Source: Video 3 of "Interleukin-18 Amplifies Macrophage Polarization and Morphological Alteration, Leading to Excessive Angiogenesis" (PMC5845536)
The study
The authors treat mouse macrophage-like RAW264.7 cells with cytokines (IL-10, IL-18, both, or none), then coculture them with mouse endothelial b.End5 cells on Matrigel, a gel used for in vitro tube formation assays, and ask how the macrophages affect the endothelial cells.

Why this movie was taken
It is one of a set of time-lapse movies comparing macrophage treatments; the others show untreated, IL-18-treated and IL-10 + IL-18-treated macrophages. Here the macrophages were treated with IL-10 (10 ng/mL, 24 h) before coculture, as the printed label says. Endothelial cells carry the membrane dye PKH67 (green) and macrophages PKH26 (red); 600,000 endothelial cells and 150,000 macrophages were plated. Grey cell outlines are also visible, probably transmitted light, but the paper does not explain them. Single panel, original magnification 200×, z-stacks every 10 min for 16 h; the clock is printed at bottom right. Scale bar 50 µm according to the matching supplementary figure.

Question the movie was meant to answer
How do IL-10-treated macrophages and endothelial cells move, contact one another and arrange themselves on Matrigel over 16 h?

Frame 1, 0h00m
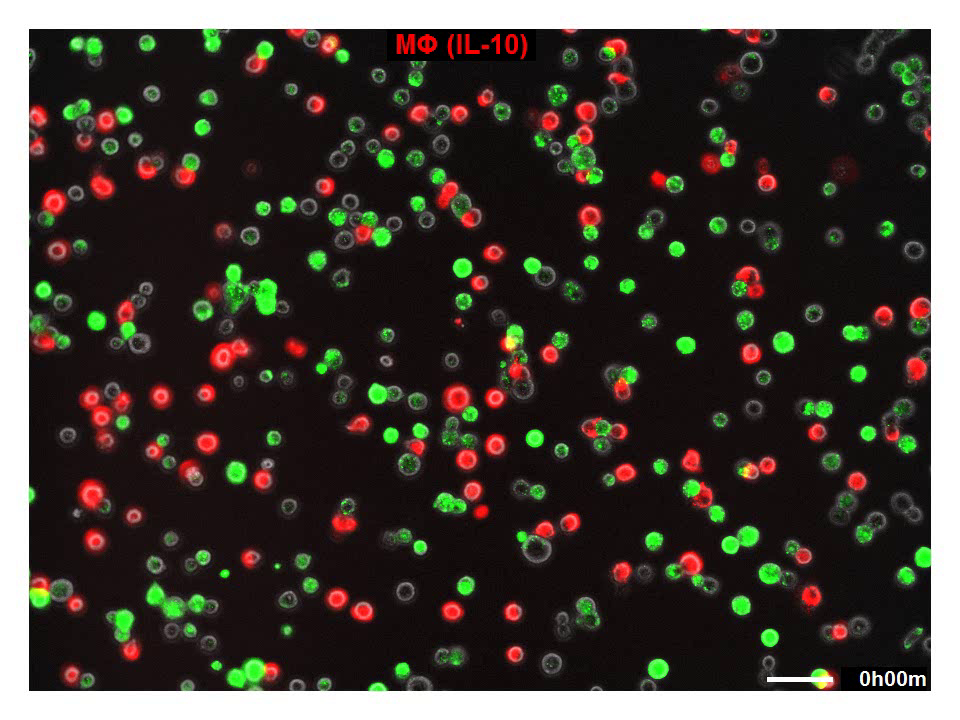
Two cell populations have been put together on a basement-membrane gel, and neither has yet organised the other. The b.End5 endothelial cells carry PKH67 and the RAW264.7 macrophages PKH26, at four to one as plated. In other Matrigel assays, endothelial cells bind laminin and collagen IV through integrins, spread, pull on the gel and one another, and join into cords within hours. Macrophages can alter this through secreted factors such as VEGF and proteases, or by direct contact. IL-10, acting through STAT3, generally pushes macrophages toward an anti-inflammatory state, so the experiment asks whether that prior conditioning changes how the two cell types move and assemble.

At 0h00m nearly all cells are still round, as expected of suspended cells that have settled but not spread. They lie scattered singly or in small clumps, with no cords. A few macrophages are already elongated or tapered, perhaps beginning to polarise. Some macrophages touch endothelial cells, but chance settling could explain this, and the rare spots of overlapping dye may simply be cells stacked in depth.

PKH67 fills some endothelial cells and appears as puncta in others, probably from uneven uptake and internalised membrane. The cells visible only as grey outlines are probably poorly labelled endothelial cells, but their identity is uncertain.

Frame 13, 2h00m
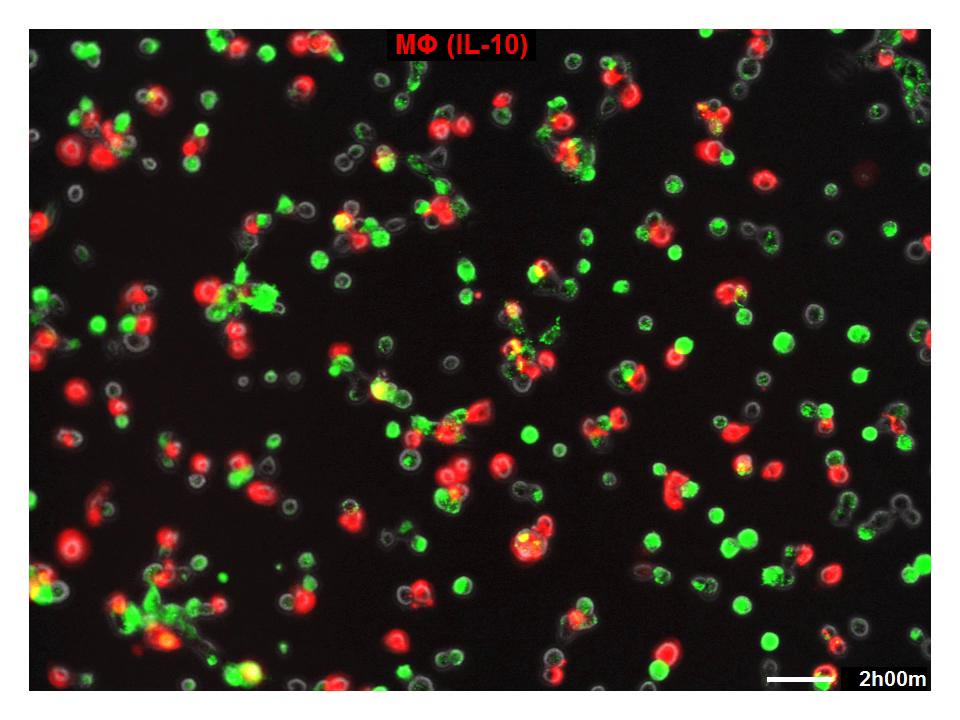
Macrophages are doing most of the moving: they crawl up to endothelial cells, so scattered cells become small mixed clusters. By 0h40 several macrophages have turned angular or tapered, consistent with actin-driven polarisation, and by 2h00 fewer are alone than at the start. Their steps between frames are about twice those of endothelial cells, many of which stay round and almost in place, so active macrophage migration explains the pairing better than settling or drift. The macrophages may be following chemoattractants or "eat-me" signals from stressed cells, or simply searching at random and sticking on contact.

Endothelial cells spread mainly within pre-existing groups, where a few extend thin processes to neighbours, probably through integrin adhesion and traction on the matrix. No continuous network exists yet.

PKH26–PKH67 overlap has become more common. In one group, macrophages spread over a large, round, sparsely labelled cell from about 0h20, and by 2h00 a small, bright PKH67 body at its edge coincides with PKH26. This could be phagocytosis of an endothelial fragment, but cells stacked in depth or membrane dye transfer remain possible. Without the other treatments, none of this can be credited to IL-10.

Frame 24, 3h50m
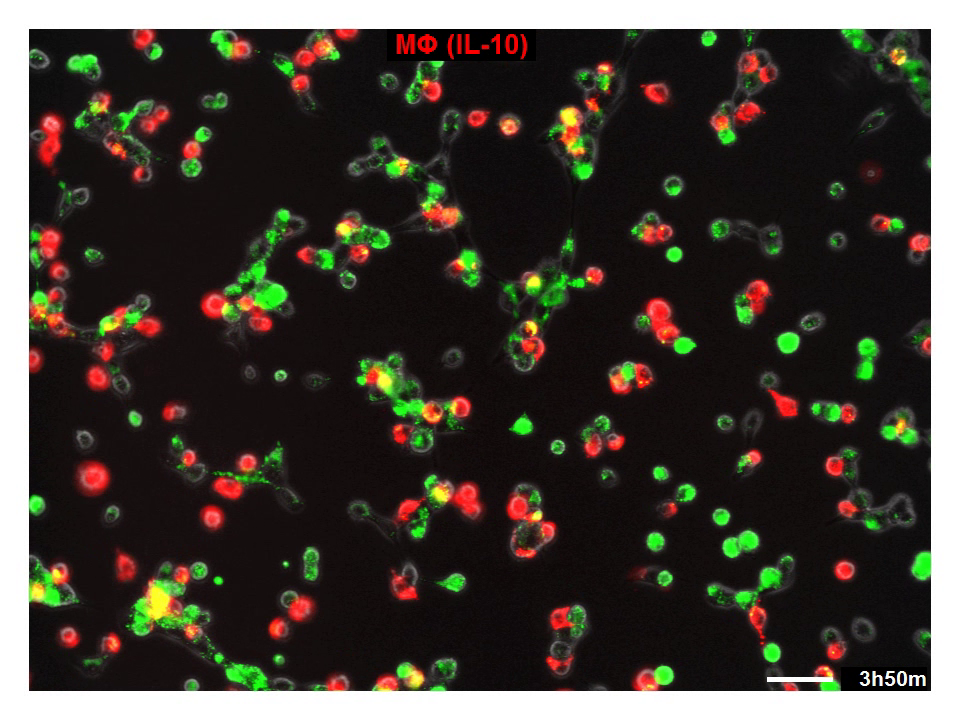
The endothelial cells are now doing more of the organising: they spread, reach neighbours and draw mixed clusters into short branching cords. In one loose group, an endothelial cell flanked by macrophages goes from compact to stretched by about 3h00, then largely holds that shape, suggesting that it has anchored to matrix or neighbours. By 3h50 thin processes span gaps between clusters, while other aggregates compact, consistent with actomyosin traction. Many isolated endothelial cells stay round, so local neighbours probably help, through cell contacts or shared pulling on the gel.

Macrophages sit along and at the ends of these cords, but whether they guide assembly or merely adhere is unclear. Some pairings are transient: one macrophage leaves its endothelial partner and becomes tapered.

The large pale cell that macrophages covered at 2h00 is intact, with macrophages now at its edge, so stacking explains most of that overlap. The small, bright PKH67 body does not stay with it: from about 2h30 it lies within the round outline of one macrophage and is still there at 3h50. That favours uptake of an endothelial fragment, although a fragment held against the macrophage's surface would look similar. Dye overlap also intensifies in compacting clusters, where stacking could explain it.

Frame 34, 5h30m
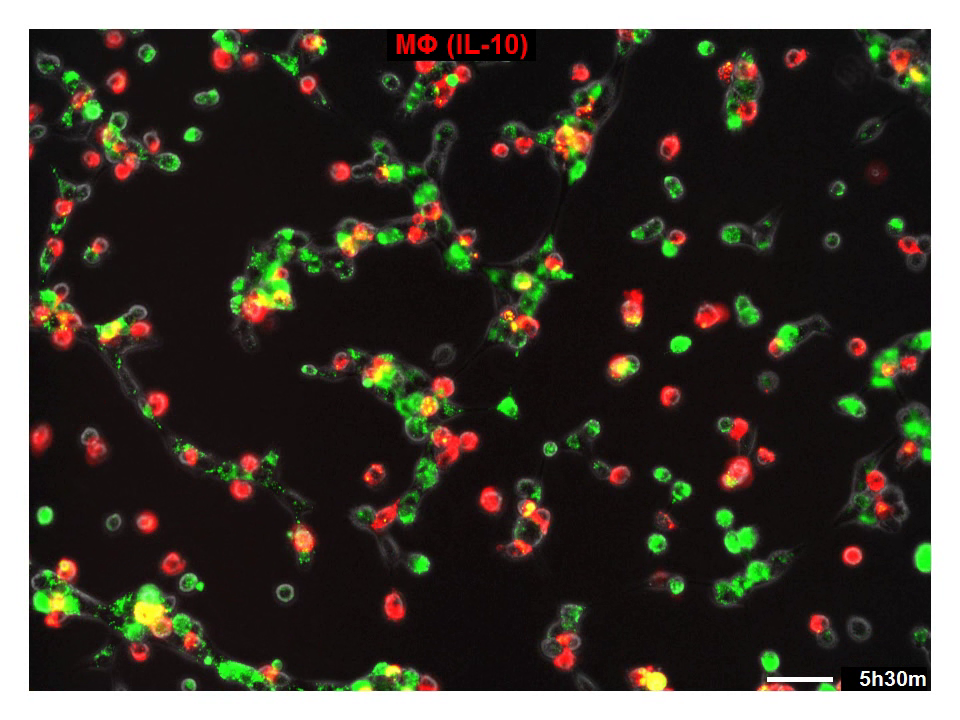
The endothelial cells are now joining short cords into longer branches, mostly by recruiting the cells lying in the gaps. Below one mixed cluster, a poorly labelled cell and a small PKH67-positive cell line up by 4h40, stretch by about 5h00, and by 5h30 complete a cord to the loose group described earlier. This supports the idea that the faint outlines are endothelial. Matrix tension between the groups could guide such alignment, with cell contacts then holding it, but neither is measured here. Other clusters merge into arcs, while many cells in sparser areas stay round, so proximity still seems to matter.

Macrophages join, slide along and leave these cords, and some gaps close without one at the bridging site. At one cord tip, however, a macrophage meets an isolated, elongated endothelial pair around 4h40; from 4h50 it overlaps the pair, and by 5h00 a thread joins the pair to the tip cell. At 5h30 the overlap is doubly labelled, but the end of an endothelial cell still projects beyond the macrophage, so stacking or dye transfer is likelier than engulfment.

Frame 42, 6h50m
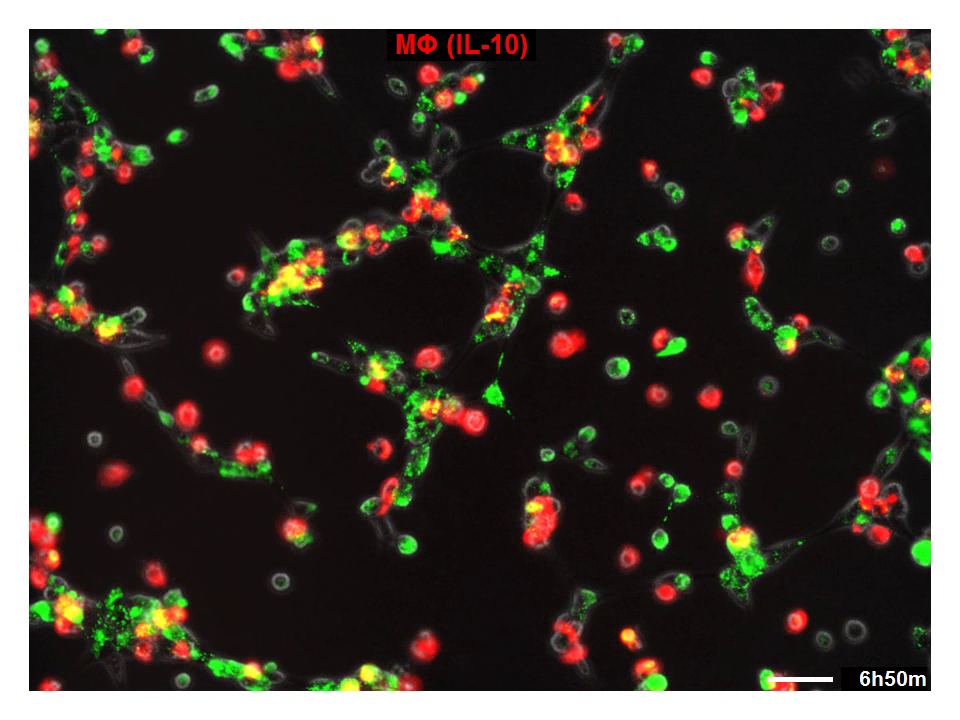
The endothelial cells are now remodelling their network as well as extending it: new bridges form while an older one thins. A PKH67-positive cell between the two central groups, earlier linked sideways, and the upper group extend processes toward each other, and by 6h20–6h50 a beaded thread spans the gap. In the sparser region, endothelial cells gather into a spread cluster with a long, thin link to a neighbouring group by about 6h10, so low density delays assembly there rather than preventing it. Meanwhile the long cord completed by 5h30 narrows, mainly after 6h20, as its cells draw apart, probably because tension exceeds adhesion at weak links.

Macrophages keep exchanging partners and crowd onto some clusters, where dye overlap rises. At the cord tip, the macrophage slides off the endothelial pair by 5h50–6h10, leaving PKH67 without PKH26, and overlaps it again from 6h30; that overlap was therefore stacking, not engulfment. In another isolated pair, the macrophage leaves between 6h20 and 6h40, and the round endothelial cell left behind shows almost only PKH67. The larger clusters remain ambiguous.

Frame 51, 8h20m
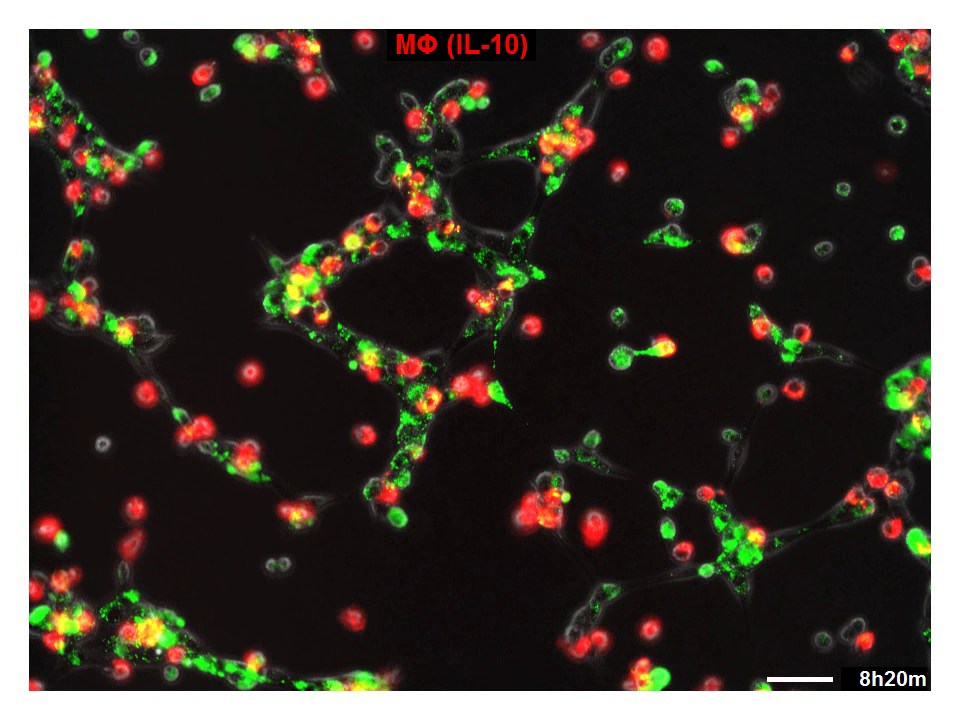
The endothelial cells are now closing cords into a mesh. From the lower central group, they stretch toward the neighbouring mixed cluster, nearly reach it by 7h40 and join it by about 8h00. Poorly labelled cells and thin processes close the opposite side, so by 8h20 endothelial cords enclose a cell-free space of roughly 7,000 µm². Traction between anchored groups probably guides these bridges, but the gap is not yet evidence of a lumen. In the sparser region, an endothelial cell is drawn along a thin link toward a star-shaped cluster while its macrophage partners come and go. The older cord still holds, so its weak links have not failed.

Near that cord's tip, a round cell with weak PKH67 splits into two equal halves between 8h00 and 8h10, and both keep some dye. This looks like cell division, so proliferation may add a few cells, but it is a single event.

Macrophages remain mobile even where the network persists, suggesting looser attachments. Beside one tapered endothelial cell, dye overlap is strong by 7h10, almost gone at 7h40–7h50 and back by 8h20, favouring stacking over engulfment there. That endothelial cell's tail also reaches a round neighbour, without a macrophage between them.

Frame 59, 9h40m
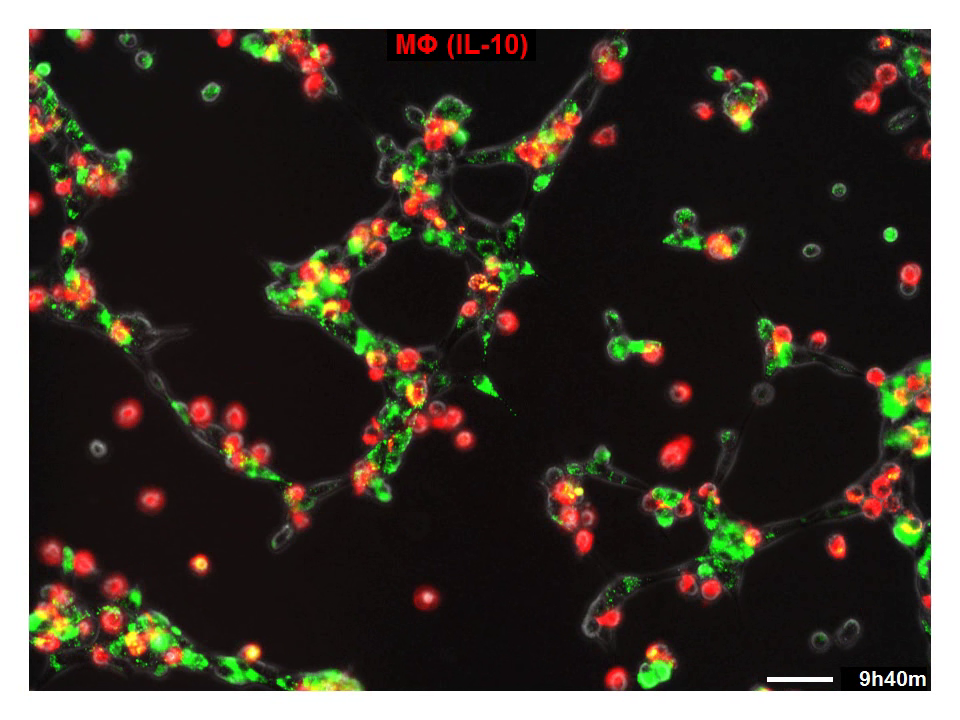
The endothelial cells are now stitching separate cords together and tightening loops already closed. The far end of the long older cord meets the foot of the central network, through a mixed cluster that lay between them and poorly labelled cells. This tie, made mainly by 8h50–9h10, shows the thinned cord still holds. The two cells from the apparent division elongate and hang from its lowest point by 9h30. In the sparser region, an endothelial pair's process meets PKH67-positive cells by about 9h00; these also approach the star-shaped cluster, extending its branches. The central cell-free space shrinks from about 6,700 to 5,700 µm² as its wall thickens, consistent with continued actomyosin traction, though cells moving inward could contribute.

Macrophages rearrange without undoing these links. A clump leaves a tapered endothelial cell by 8h50 and scatters beside the nearby cord by 9h30, yet that cell keeps its shape and threads, so it needs no continuous macrophage contact. At the tail linked to a round neighbour, a macrophage is clear of it at 9h10, leaving almost only PKH67, and one is back by 9h30, again favouring stacking there. By contrast, one macrophage leaves the lower-left cluster at about 8h50–9h00 and carries a small, ring-like PKH67 body into open gel, still with it at 9h40, which favours uptake or an attached fragment.

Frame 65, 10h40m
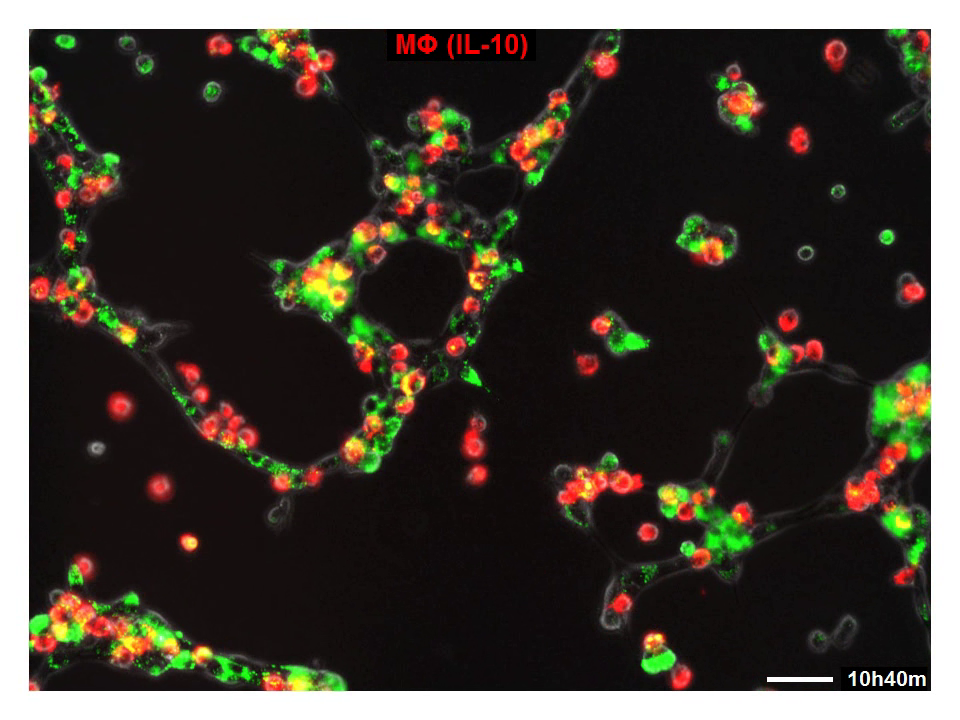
The endothelial cells are now consolidating: they close one large loop in the sparser region and smooth the cords they already have. There, a round, poorly labelled cell already threaded to the star-shaped cluster's upper arm is met at about 10h00–10h10 by a process from the PKH67-positive group above it, so a ring of cells now surrounds a wide gap. The thread between the mixed cluster and the star's lower arm is older, but a cell at its upper end draws out into a triangle, as expected under tension. The long cord evens into a smoother arc and its junction with the central network fills with PKH67-positive cells, which would follow if tension is shared among well-anchored cells. The central space becomes rounder and shrinks from about 5,700 to 4,100 µm², mainly before 10h20, while the small gap above it narrows. Not all cells spread: an isolated mixed group compacts instead.

Macrophages swarm on the triangular cell's cluster at 9h50–10h10, then thin out, and the thread persists. Several leave the central cord and are in open gel by 10h10, perhaps searching for other contacts. On an isolated endothelial pair, overlap peaks near 10h00 and clears as a macrophage appears on the opposite side, suggesting that it crawled across rather than engulfed its partner.

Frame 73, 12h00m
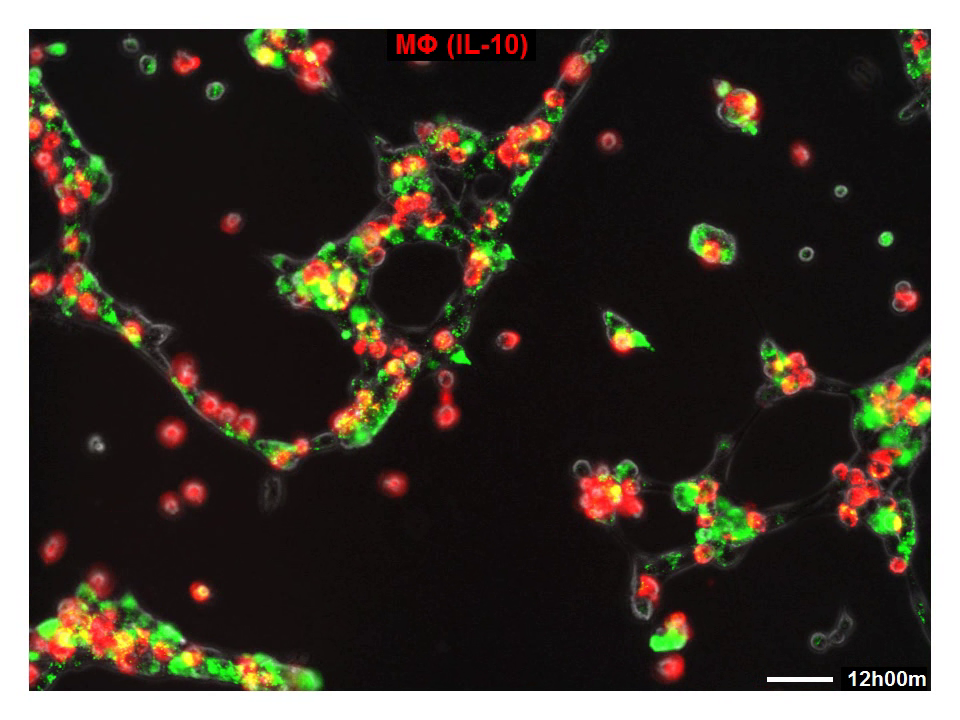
The endothelial cells are now tightening the network more than extending it. The long cord shortens and is drawn toward the central network. The poorly labelled pair hanging from its lowest point lags behind, and by 12h00 only a narrow gap or fine process separates it from the cord, as if its contact were strained while the cord held. The central space shrinks further, from about 4,100 to 3,000 µm². Thin processes subdivide the narrowing gap above it, and the upper clusters draw together. In the sparser region, the star's lower arm and neighbouring mixed cluster are drawn inward. Sustained actomyosin traction probably drives this; nearby, an isolated endothelial pair merges into a spindle with a macrophage lying over it from about 11h30.

Macrophages regather on that mixed cluster, mainly by 11h20, and it becomes compact; one crosses open gel alone. The lone macrophage that left the lower-left cluster keeps its doubly labelled core as it moves, favouring uptake of endothelial material or dye transfer over stacking, though a tightly attached fragment is possible.

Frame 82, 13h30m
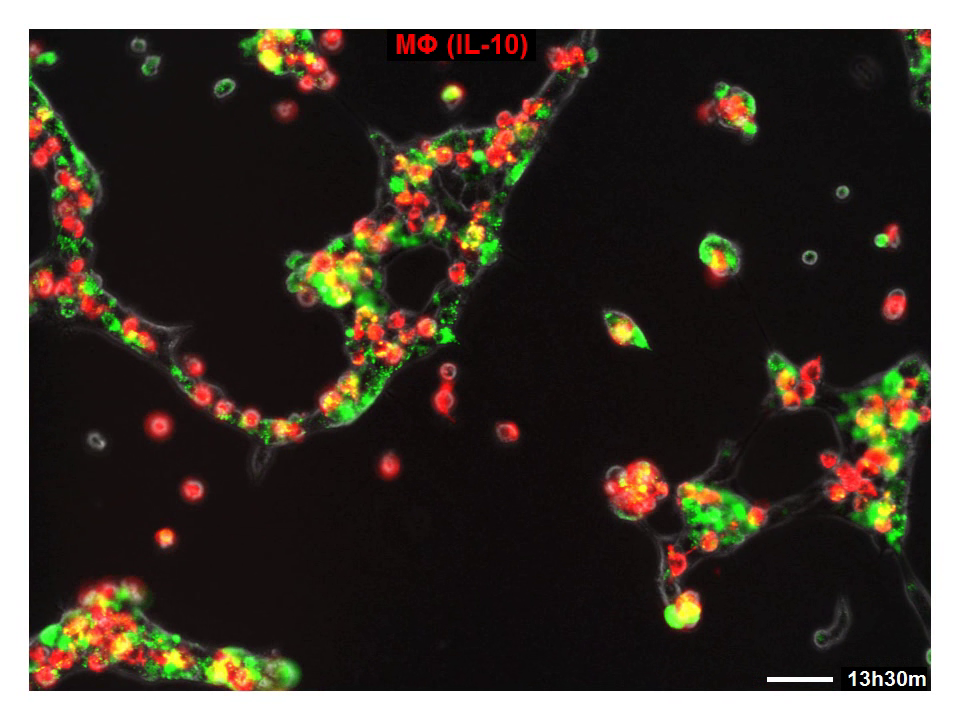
The endothelial cells continue to tighten the network, and the newest link forms at its margin. The lower arm of the star-shaped cluster meets the mixed pair beneath it between 12h20 and 12h30 and then holds it as a doubly labelled tip. The central space almost halves, from about 3,000 to 1,700 µm², as its wall fills in, and the long cord is drawn further upward, consistent with continuing traction. The poorly labelled pair hanging from that cord clearly touches it again from about 12h30, so its strained contact re-formed or a fine process had held throughout.

Macrophages still make brief contacts: one touches a tip of the central network at about 12h30, has left by 12h40 and crosses open gel. The macrophage-rich cluster beside the star rounds up and shifts toward it, perhaps reeled in by its threads. The lone doubly labelled macrophage keeps its signal while moving away from the lower-left cord, and at 12h30 the PKH67 body bulges at its edge as a separate ring. That strengthens the case that it carries a discrete piece of endothelial material, inside or attached, rather than diffusely transferred dye.

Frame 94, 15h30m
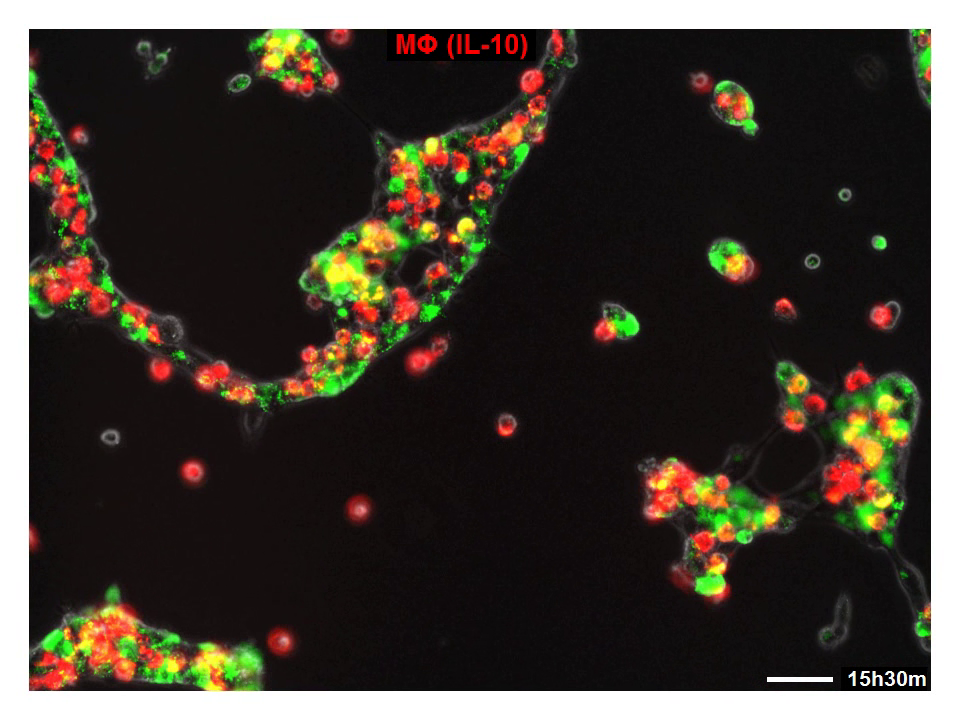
The endothelial cells are now condensing the network into fewer, thicker masses, adding little new reach. The central space narrows steadily to a small hole of a few hundred µm² and the long cord is drawn further upward, as expected if actomyosin traction continues while junctions hold. In the sparser region, the macrophage-rich cluster joins the neighbouring endothelial cells by about 14h10, supporting my suggestion that it was being reeled in, and the loop beside the star-shaped cluster shrinks. Protrusions also retract: a poorly labelled cell on the long cord loses its pointed tip and bulges, and the isolated spindle rounds up by 14h30 with a macrophage beside it. Its two dyes now lie largely side by side, favouring stacking there.

Macrophages still roam, but most in open gel are round. A separate doubly labelled cell reaches the top of the central network by 13h50. The lone macrophage near the lower-left cord moves about 45 µm per frame after 13h50 and blurs out of focus with little PKH67 visible at 14h10–14h30; what is probably the same cell shows weaker overlap again from 14h40. That fits a carried fragment passing through focus, but its identity across the gap is not certain.

